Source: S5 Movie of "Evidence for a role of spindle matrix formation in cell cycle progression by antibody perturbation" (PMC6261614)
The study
The authors film fluorescently tagged proteins in living syncytial Drosophila embryos, in which many nuclei share one cytoplasm. They ask how cell cycle proteins are placed during mitosis, and how this relates to the spindle matrix, a proposed assembly without a membrane that surrounds the spindle. Other embryos in the study are injected with colchicine or an antibody.

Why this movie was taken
It is the untreated, uninjected reference for Cyclin B, covering a mitotic cycle. The embryo expresses Cyclin-B-GFP (green, a mitotic cyclin that interacts with Cdk1) and H2Av-RFP (red, a histone that marks chromosomes). The three panels appear to be, left to right, the merge, green alone and red alone. Confocal microscopy, 63x objective; whether it is a single plane or a projection is not stated. The movie covers 13 min 30 s in 88 frames, so about 9 s apart if evenly spaced. There is no printed clock or scale bar.

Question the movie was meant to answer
Where is Cyclin B relative to the nuclei and chromosomes, and do its location and level change over the cycle?

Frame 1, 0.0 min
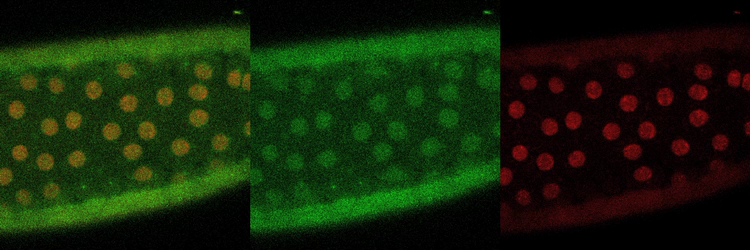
The embryo is a syncytium: its nuclei lie in one shared cytoplasm beneath the surface and divide nearly in step, without cytokinesis. Cyclin B binds and activates Cdk1, whose activity drives chromosome condensation, nuclear envelope changes and spindle assembly; destruction of the cyclin through the APC/C then permits mitotic exit. In fly embryos the envelope opens mainly near the spindle poles and remnants surround the spindle, so a protein's position need not simply follow free mixing with the cytoplasm. This untreated embryo shows where Cyclin B sits, and how its level changes, as the chromosomes marked by H2Av pass through a cycle.

The nuclei are now in interphase, or perhaps very early prophase. H2Av fills each round nucleus almost evenly, so the chromatin is still decondensed, and the nuclei look alike, as expected of a synchronous cycle. Their wide spacing suggests one of the earlier blastoderm cycles. Cyclin B-GFP is spread through the cytoplasm but is already about 1.6 times as bright inside the nuclei, implying that some has been imported or retained there before visible condensation. The bright embryo margin appears in both channels, so it probably includes autofluorescence and is not safe evidence of cortical Cyclin B.

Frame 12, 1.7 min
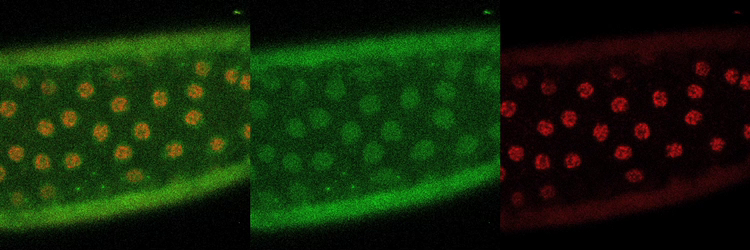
The nuclei have entered prophase almost together. H2Av, nearly uniform at the start, grows grainy and then gathers into bright clumps and short threads separated by dark gaps, as expected when rising Cdk1 activity and condensins compact the chromosomes. The change is gradual over about a minute and a half, and no nucleus has yet lined up its chromosomes on a plate.

The nuclear domains of Cyclin B enlarge by nearly a fifth in area while their contrast with the cytoplasm stays at about 1.6-fold, so each nucleus holds more Cyclin B in total and import probably continues. The cytoplasm itself also brightens by some 8%, while the margin stays constant, which suggests that new cyclin is being made. Cyclin B does not follow the chromosome clumps: its signal fills a smooth area that extends slightly beyond the H2Av, so most of it probably occupies the nucleoplasm rather than chromatin. Several of these areas are now oval or slightly pointed, perhaps where centrosomes press on the envelope, but neither is labelled. The sharp outline shows that Cyclin B is not mixing evenly with the cytoplasm, and nothing suggests its destruction.

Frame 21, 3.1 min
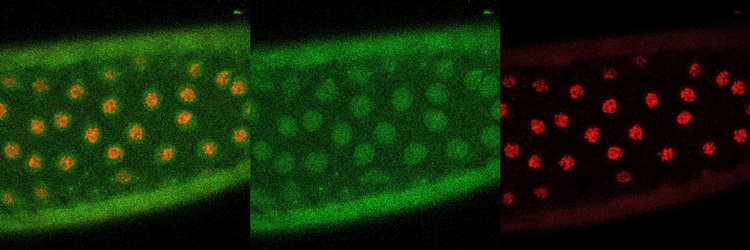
The chromosomes are compacting further and drawing together as the nuclei pass through mid to late prophase. H2Av changes gradually, with the fine clumps and threads merging into fewer, thicker and brighter masses while each chromosome group shrinks by about a fifth in area and becomes more irregular. No metaphase plate has formed, so the chromosomes are condensed but not yet aligned.

Cyclin B does not contract with them. Its smooth, roughly round domain becomes slightly larger, leaving a wider Cyclin B-rich zone around the chromosomes. This strengthens the earlier reading that most of it is not bound to chromatin. It stays about 1.6 times as bright as the cytoplasm, and both continue to brighten slowly, so Cyclin B is accumulating across the embryo rather than being lost, consistent with rising Cdk1 activity. A smooth, growing outline fits an envelope that is still closed and importing; local opening near the poles cannot be excluded without an envelope or tubulin marker.

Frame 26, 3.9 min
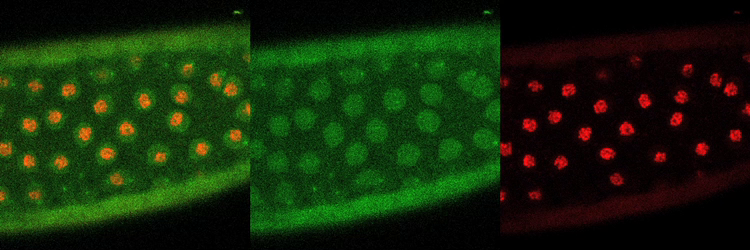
The chromosomes continue to compact in late prophase inside nuclei that are still swelling. H2Av forms slightly tighter, coarser clusters, some with a dark centre like an open ring. The change is slow and shared, and no cluster has yet flattened into a plate. Condensation alone can explain the tightening, because nothing yet shows that spindle microtubules have reached the chromosomes.

Cyclin B stays concentrated in smooth, round to oval domains that are again slightly larger, so the chromosome-free zone widens further. Its contrast with the cytoplasm now begins to rise, from about 1.6-fold to 1.7-fold, suggesting that import is outpacing the slow brightening of the cytoplasm. The chromosomes sit off-centre in a few domains, which again argues against chromatin setting the boundary. A growing, filling domain fits a largely closed envelope better than retention among its remnants.

The nuclei also drift together along the embryo, each carrying its Cyclin B domain, probably through bulk flow of the shared cytoplasm or a shift of the whole embryo.

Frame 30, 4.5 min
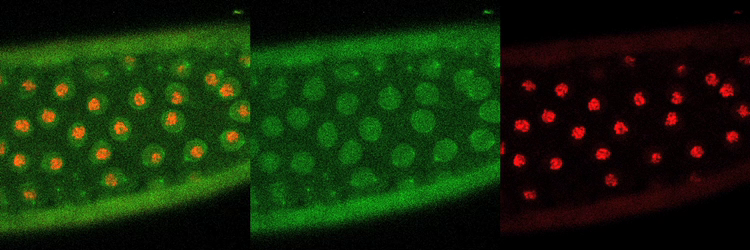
The nuclei remain in late prophase, with chromosomes gathering but not aligning. H2Av clusters become a little more compact, and several of the dark centres seen at 3.9 min narrow or fill in, as condensing chromosomes leave the nuclear periphery. The change is small and gradual, and none has become a plate.

Cyclin B still fills the whole round-to-oval domain, including the broad chromosome-free zone. The domains grow by about another 5% and brighten by a few per cent, in step with the cytoplasm, so the nuclei are still gaining Cyclin B and the APC/C has not begun substantial destruction here. A few domain edges look faintly brighter, though most do not, and a few have a bright spot at a tapered corner. Cyclin B is known to associate with centrosomes, so these spots may be spindle poles, but noise and the lack of a pole marker leave this a guess.

The nuclei continue drifting together with their domains while a speck outside the embryo stays put, favouring movement of the cytoplasm or embryo over stage drift.

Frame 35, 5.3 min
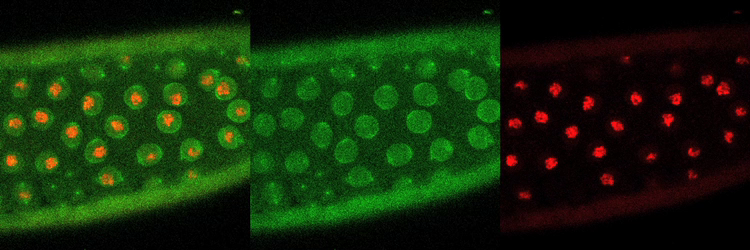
The nuclei are loading Cyclin B fastest now, at the end of prophase. Within 50 s the nuclear domains swell by about 14% in area and their contrast with the cytoplasm climbs from about 1.7-fold to 1.85-fold, so import or retention has accelerated. In other work active cyclin B-Cdk1 promotes its own nuclear entry, which would suit this surge, though activity is not reported here. Cyclin B also builds up at the edge: rims become clear from about 4.8 min and now outline roughly a third of the domains as a thin line, suggesting gathering at the nuclear envelope or membrane close around it.

The rim does not prove that the envelope is tight. In a companion movie from this study, Cyclin B rims remain while a 70 kDa dextran is entering the nuclei, so the envelope here may be starting to leak. The smooth, swollen outline still places these nuclei before spindle formation.

The chromosomes become slightly more compact and lumpy, often off-centre, with no plate yet. They stay well inside the rim, so chromatin is not the source of the edge signal. Bright Cyclin B spots, some at domain corners, persist and remain plausible centrosomes.

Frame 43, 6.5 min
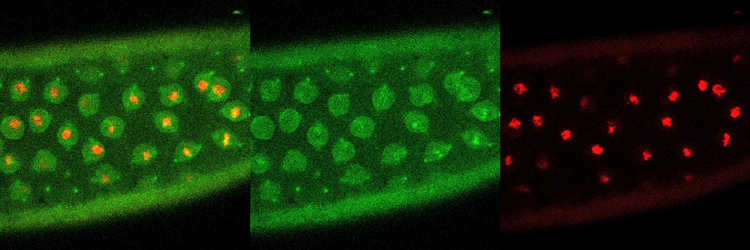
The nuclei are passing into prometaphase one after another, in a wave across the embryo. The rims become commonest at about 5.6 min, outlining more than half of the domains, and are almost gone by 6.4. At the end where the change begins, domains lose their smooth round outline at about 5.7 min. Their neighbours follow by 6.1 to 6.5 min, becoming pointed or lemon-shaped with bright Cyclin B spots at their tips, while many nuclei at the far end are still round. This suits envelope opening at the poles as spindles form, and makes centrosomes a better explanation for the spots.

The reshaped domains shrink but keep brightening, to nearly twice the cytoplasmic level, so whatever opening has occurred has not let Cyclin B simply mix away. The cytoplasm brightens too, perhaps partly by leakage from the nuclei, and Cyclin B overall is still increasing. In the most advanced nuclei, Cyclin B also brightens over the chromosomes, now compact or short bars, perhaps at kinetochores, where it is known to bind. Some H2Av clusters fade, most likely by leaving focus.

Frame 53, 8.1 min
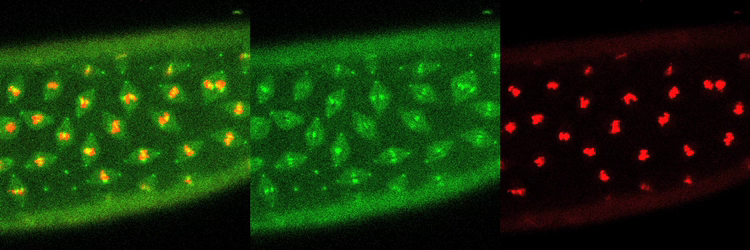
The prometaphase wave has now crossed the visible embryo, and most nuclei are becoming spindle-shaped and approaching metaphase. The last round domains at the far end lose their outlines between about 7.0 and 8.1 min, roughly two minutes after the first. Such a wave suits Cdk1 activation spreading through shared cytoplasm, though activity is not measured here.

Cyclin B now fills most spindle regions at nearly twice the cytoplasmic level, with spots at the tapered tips that are probably centrosomes. It also brightens into spots or short bars over the chromosomes, probably including kinetochores and perhaps overlapping midspindle microtubules. Retention after this reshaping fits envelope remnants or binding to spindle or matrix components. The cytoplasm keeps brightening, and total Cyclin B is still rising across most of the embryo, levelling off only at the end that led the wave.

H2Av masses become compact, some bar-like or two-lobed. The lobes do not move apart, so this is congression rather than anaphase. Clusters faint at 6.5 min brighten again, supporting a focus change. Near the leading end, two domains that were touching at 6.5 min lose the seam between them by 6.8 and share one large, irregular outline with several points, so neighbouring spindles have probably fused, although overlap in depth is possible.

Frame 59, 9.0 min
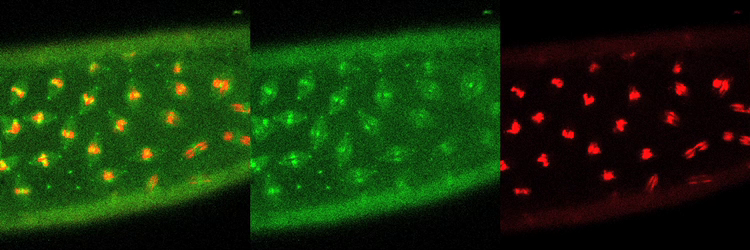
The nuclei have begun anaphase in a second wave, starting at the end that entered prometaphase first. The leading H2Av masses fray at about 8.4 min, stretch into parallel strands by 8.7, and by 9.0 form two separating sets, some with trailing arms. This is abrupt after minutes of slow congression, as expected once separase cuts cohesin. At the far end, chromosomes remain compact.

Cyclin B falls in the same order. Spindles at the leading end fade towards the cytoplasmic level, while those at the far end keep bright bodies, pole spots and bars over the chromosomes. About half of a leading spindle's Cyclin B excess has gone by the time its chromosomes lengthen, so loss begins before separation. The pole spots and tapered ends mostly fade further than the centre, where a patch over the chromosomes remains; in other work on fly embryos cyclin B likewise disappears from the poles toward the equator.

Bleaching would not spare neighbours. The cytoplasm around the dimming spindles brightens slightly at first, so some Cyclin B may be released, but the summed local signal falls by more than a tenth, favouring APC/C-driven destruction.

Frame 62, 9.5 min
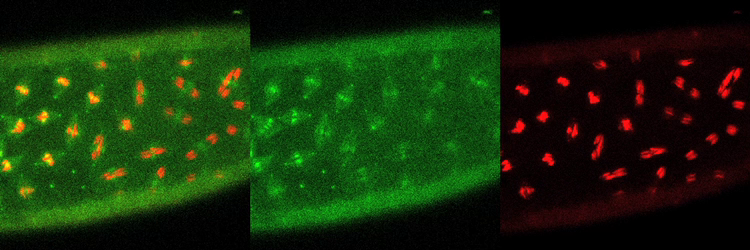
The anaphase wave has now reached the middle of the visible embryo, while nuclei at the far end still wait with compact chromosomes. Each split is quick: one nucleus that was only fraying at 9.0 min forms parallel strands by 9.2, and two separate sets lie apart by 9.3 to 9.5, their arms trailing as spindle forces draw the sisters poleward.

Cyclin B loss advances with this front. Splitting nuclei lose their bars over the chromosomes and most of the spindle signal, yet a faint patch remains between some separating sets, so clearance from the spindle is not complete when sisters part. Waiting nuclei keep bright Cyclin B bars and pole spots, again favouring local, APC/C-driven destruction over bleaching. At the leading end the cytoplasm itself is now dimming, by nearly a tenth from its peak, while cytoplasm at the far end is still brightening. Loss is therefore spreading beyond the spindles.

In the large shared domain, one chromosome group splits before its partner, then both stretch side by side. Its Cyclin B spots outlast those of nearby spindles, perhaps because lagging attachment delayed APC/C activation there.

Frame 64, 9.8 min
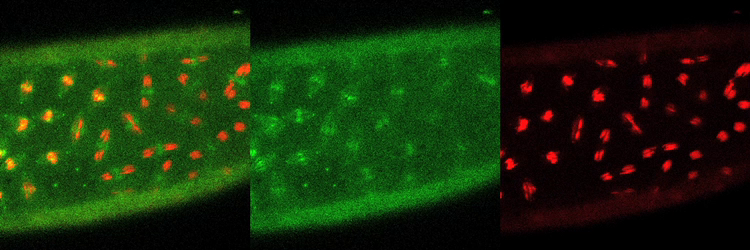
The anaphase wave advances by about one nucleus toward the far end, while sister sets behind it move clearly apart. A mid-embryo nucleus still compact at 9.5 min stretches by 9.6 and forms two sets joined by a strand by 9.8. Behind the front, each pair is now separated by a chromosome-free gap, and the leading nuclei have drawn into compact masses, probably in late anaphase. In the large shared domain the sets part with a thread still between some of them, either lagging arms or a bridge.

Cyclin B is now also falling in several far-end spindles whose chromosomes have not split: their bars over the chromosomes and pole spots dim visibly. This strengthens the view that loss begins before separation, as expected if the APC/C acts on spindle Cyclin B and securin together. A faint patch lingers between many separated sets, probably in the spindle midzone. Isolated spots away from chromosomes persist, perhaps free centrosomes. The cytoplasm at the leading end is now about 15% below its peak and that in the middle has begun to dim, so a cytoplasmic loss follows the spindle loss along the embryo.

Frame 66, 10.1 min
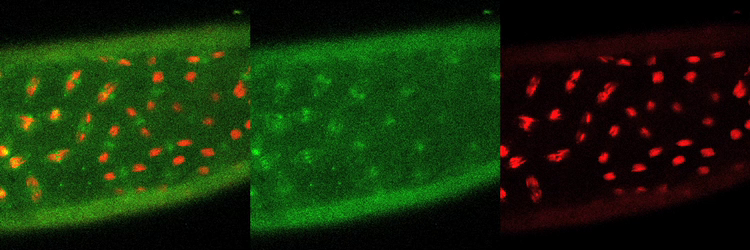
The anaphase wave is now entering the far end, where several nuclei that were compact at 9.8 min are pulling their sisters apart. Three neighbours there lengthen by 9.9 min and are stretched by 10.1, one already two-lobed, while another close by has formed two sets. A few still hold compact or merely fraying chromosomes. The three that stretch had already lost much of their Cyclin B by 9.8 min, which supports spindle loss beginning before visible separation, as expected if the APC/C acts on cyclin and securin together. The brightest Cyclin B left is in the spindles at the extreme far end, the last to be reached.

Behind the front, the mid-embryo nucleus joined by a strand at 9.8 min has two clear sets by 9.9, so that strand was probably trailing arms. Older sets draw in their arms and become smoother as they near the poles. Faint Cyclin B patches persist between some of them, probably in the midzone. The cytoplasm dims in the same order as the spindles did: it is now over a fifth below its peak at the leading end, while at the far end it is only reaching its maximum. A graded front of this kind does not suit bleaching and fits destruction of cytoplasmic Cyclin B as well.

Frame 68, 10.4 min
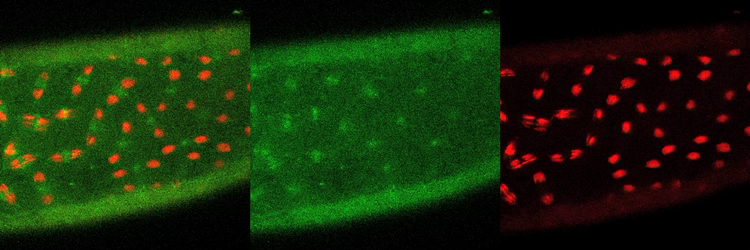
The anaphase wave has reached the last nuclei at the far end, and nearly all visible chromosome groups have now split or are stretching. The three neighbours stretched at 10.1 min form two sets each by 10.2 and open a clear gap by 10.4, while a forked mass beside them becomes parallel strands and then two trailing sets. A nearby holdout stays compact until 10.2 and lengthens by 10.4.

Cyclin B dims sharply in the extreme far-end spindles as their chromosomes stretch, so the last bright store is being cleared, probably by the APC/C. The holdout still carries a Cyclin B bar as it begins to lengthen, so loss starts early but need not be complete before sisters move. Small patches remain between many separated sets, probably in the midzone.

In the earliest dividers, the sets grow rounder and smoother, fitting late anaphase or early telophase, but they have not visibly decondensed or regained Cyclin B. The cytoplasm around them has lost over a quarter of its peak signal, the middle less, and the far end hardly any.

All the nuclei are being carried toward the leading end by a flow that has been building since about 9.3 min and is nearly twice as fast there as at the far end.

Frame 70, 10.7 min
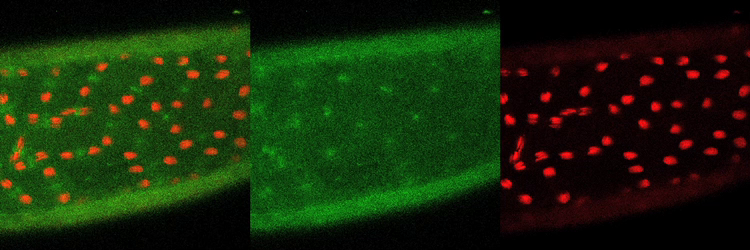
The last holdout is now dividing, so the anaphase wave has passed through essentially all the visible nuclei. Its chromosomes, just stretching at 10.4 min, become parallel strands by 10.6 and two sets with trailing arms by 10.7. Its Cyclin B bar persists at 10.6 but shrinks to a small patch between the parting sets by 10.7, again showing that spindle clearance can finish after sisters start to separate. An oblique group at the far end is also drawn out into strands.

Behind the front, sister sets that still had loose arms at 10.4 min become compact and rounded, as arms are pulled in during late anaphase. Some Cyclin B patches between older sets fade, while a few narrow to a short bar or a small spot, perhaps a remnant held on bundling midzone microtubules; in fly S2 cells a faint Cyclin B pool does sit at the spindle midzone (PMC6706241). No set yet swells or clearly regains Cyclin B, so nuclear reformation is not evident. Cytoplasmic Cyclin B keeps falling, now by about 30% from its peak at the leading end and only slightly at the far end, so destruction or dispersal is no longer confined to spindles. The flow toward the leading end continues to quicken.

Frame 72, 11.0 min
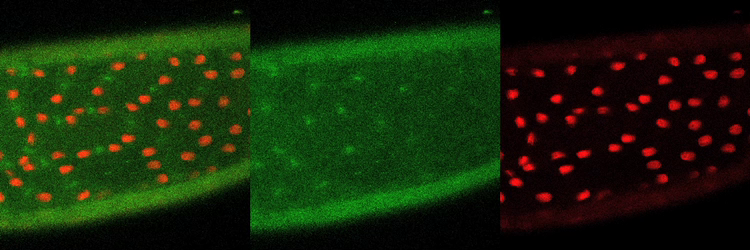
The last nuclei to divide now complete sister separation. The final holdout's two stranded sets move almost twice as far apart and draw in their arms, becoming short, compact masses by 11.0 min. The oblique far-end group likewise resolves into two sets with a clear gap, but one of them comes to rest against a daughter of the neighbouring spindle. Small Cyclin B patches remain between these late pairs, probably in the midzone, while the leading end is nearly free of them. The cytoplasm is about a third below its peak there and less than a tenth below at the far end, so Cyclin B loss is general but staggered.

The earliest dividers are probably entering telophase: H2Av masses there look slightly fuller, dimmer and grainier, as if chromatin is loosening while Cdk1 activity falls. Most of them also become slightly brighter in Cyclin B than the cytoplasm, a first hint of renewed import.

The nuclei travel toward the leading end at some three nuclear diameters a minute, more slowly at the far end, while the speck outside stays put. This favours cytoplasmic flow over a rigid shift. Cortical contraction drives such flows in earlier fly cycles (PMC10645513), and release from Cdk1 triggers contraction in starfish oocytes (PMC5636809); a link here is a guess.

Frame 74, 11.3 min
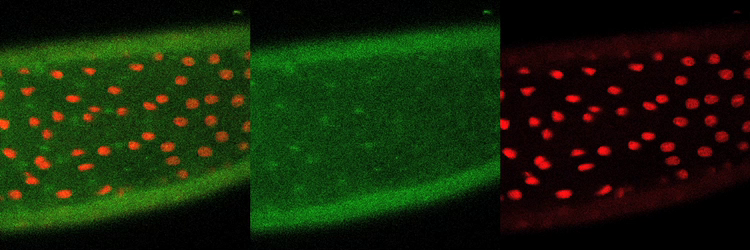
The wave of mitotic exit is now moving through the embryo, and the leading nuclei are in probable telophase. There the H2Av masses become larger, rounder and dimmer, with a mottled interior, while those at the far end stay smaller, bright and dense. Because this graded change persists as the nuclei move, it strengthens the 11.0 min reading that chromatin is loosening, as expected when Cdk1 targets are dephosphorylated and new envelopes form; the envelope itself is unlabelled.

The last Cyclin B patches between sister sets fade, leaving a few faint spots in the middle and far end, so spindle clearance is nearly complete. Nearly all the leading nuclei are now slightly brighter in Cyclin B than the cytoplasm around them, whereas the dense far-end masses are slightly darker, which suggests that import is resuming through rebuilt envelopes where exit is most advanced. The cytoplasm continues to dim, by more than a third from its peak at the leading end and about an eighth at the far end.

The nuclei continue moving rapidly toward the leading end, about equally across the embryo's width. The leading end is starting to slow while the far end is still speeding up, again favouring cytoplasmic flow over a rigid shift.

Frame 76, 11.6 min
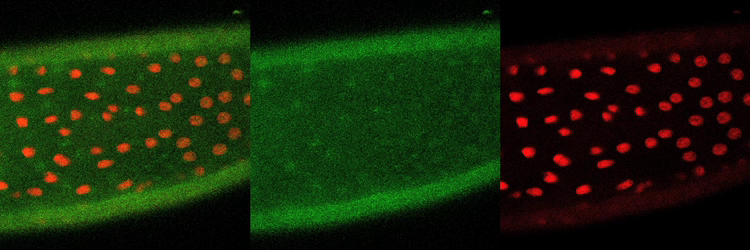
Telophase is spreading back toward the far end as chromatin loosens in the wake of the anaphase wave. At the leading end the H2Av masses are now round, dim and mottled, with darker interiors. Mid-embryo nuclei become fuller and grainier, while far-end nuclei are still brighter and denser, though several have begun to round up. This order fits progressive loss of Cdk1-driven phosphorylation and rebuilding of envelopes, which are unlabelled.

At the far end, the two touching H2Av masses, daughters of neighbouring spindles, become one oval with a faint seam, and a small fragment joins a neighbouring mass. These could be sets enclosed together or a late chromosome being gathered in, but overlap in depth is equally possible.

The remaining Cyclin B patches fade further. All the leading nuclei now stand faintly above the cytoplasm in Cyclin B, and many in the middle are just beginning to, while far-end masses do not, so import is resuming in the order the nuclei divided. The cytoplasm keeps losing signal, about 40% from its peak at the leading end.

Flow toward the leading end continues, faster at the far end, so nuclei are being drawn slightly closer together.

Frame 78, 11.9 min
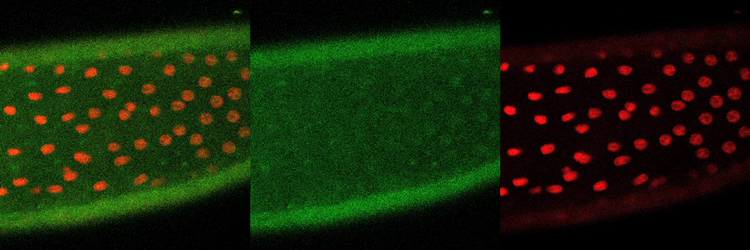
The leading nuclei are moving from telophase into early interphase, and they are taking up Cyclin B again. Round Cyclin B patches coincide with all the round, mottled H2Av nuclei there and move with them. Mid-embryo nuclei now show the same enrichment more weakly, and the far-end ones are only just reaching the level of the cytoplasm. The graded order, following the anaphase wave, fits import resuming through rebuilt envelopes, drawing on cyclin left in the cytoplasm, which is itself still dimming.

Chromatin loosening keeps spreading back: mid-embryo nuclei become rounder and grainier, while the far-end ones remain brighter and denser. There, the fragment that seemed to join its neighbour at 11.6 min reappears as a small separate bud, so overlap now fits better than incorporation. The two touching masses stay together as a lobed oval.

Flow continues toward the leading end, about one and a half times as fast at the far end, crowding the nuclei and bringing new ones into view.

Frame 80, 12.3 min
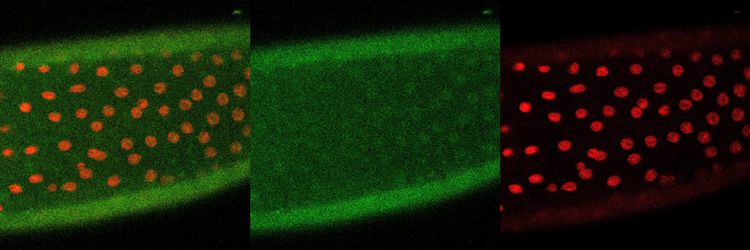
Telophase is giving way to interphase across more of the embryo. Mid-embryo nuclei, still partly oval at 11.9 min, become rounder and evenly mottled, several with a dark centre, while far-end masses swell, dim and turn grainy; only the last few stay dense. The chromatin is therefore decondensing in the order the nuclei divided, as expected while Cdk1-driven phosphorylation is reversed and envelopes, unlabelled here, rebuild.

Cyclin B enrichment grows over the leading nuclei, is now present in all the mid-embryo ones and is just detectable in most at the far end. Import is therefore spreading in the same order as decondensation. The contrast is partly helped by the cytoplasm, which goes on dimming everywhere.

The small body beside a far-end nucleus is now rounded and distinct, so it may be a micronucleus, or a nucleus at another depth. The touching pair keeps its seam, which argues against full fusion.

Flow has slowed at the leading end to about a third of its peak speed by 12.3 min but remains strong at the far end, crowding the nuclei further.

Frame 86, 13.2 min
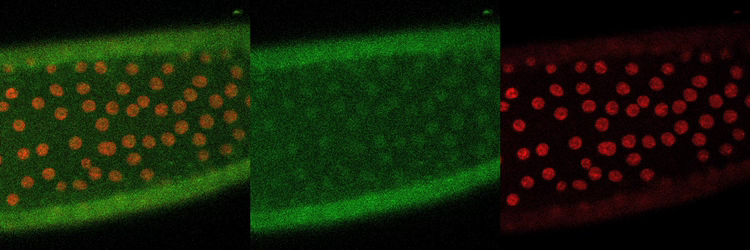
The nuclei have now returned to interphase across the visible embryo, and renewed Cyclin B accumulation has followed the same order. Far-end H2Av masses, dense and oval at 12.3 min, round up by about 12.7 and become larger, dimmer and mottled by 13.2, as expected when decondensing chromatin fills growing nuclei.

Faint round Cyclin B patches now match essentially all the nuclei, including those at the far end, while the leading ones have stopped gaining. This makes renewed nuclear import or retention convincing. The cytoplasm has fallen back to about its opening level, so the nuclei probably draw at least partly on cyclin that escaped destruction, though new synthesis may contribute. The cycle is thus returning toward its opening state.

The touching pair remains lobed. The small body beside a nucleus also becomes mottled, so it behaves as a separate small nucleus, or one cut off-centre.

Leading nuclei begin to drift back from about 12.7 min and far-end flow stops by about 13.0, perhaps as cortical contraction relaxes.

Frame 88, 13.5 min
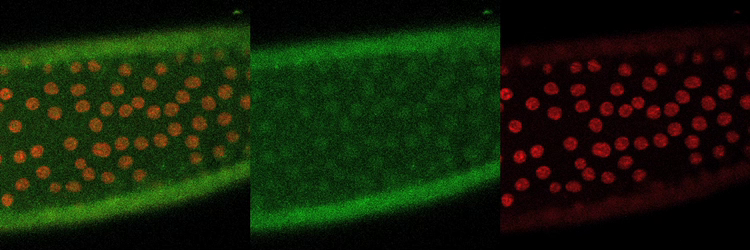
The nuclei are settling into the next interphase, with only small changes. H2Av stays mottled but becomes slightly more even in several nuclei as they fill out, consistent with continued decondensation and growth. Cyclin B is now enriched about equally in all the nuclei from the leading end to the far end, so the staggered start of import has evened out. The enrichment over the cytoplasm is still less than half of that at the movie's start, so re-accumulation is incomplete.

The touching pair now looks like one large, smooth oval with a less distinct seam. It covers about one and a half times the area of a typical nucleus and carries about 1.7 times the H2Av signal, as expected if the daughters of two spindles have fused, although overlap in depth remains possible. The small neighbouring nucleus stays separate.

All the nuclei now drift back toward the far end by similar distances while the outside speck stays put, suggesting a general recoil of cytoplasm after the mitotic-exit flow.

Over the cycle, Cyclin B thus accumulates in nuclei and cytoplasm, moves to rims, spindles and chromosome-associated sites, is lost first from spindles and then from the cytoplasm in a wave, and returns to nuclei.

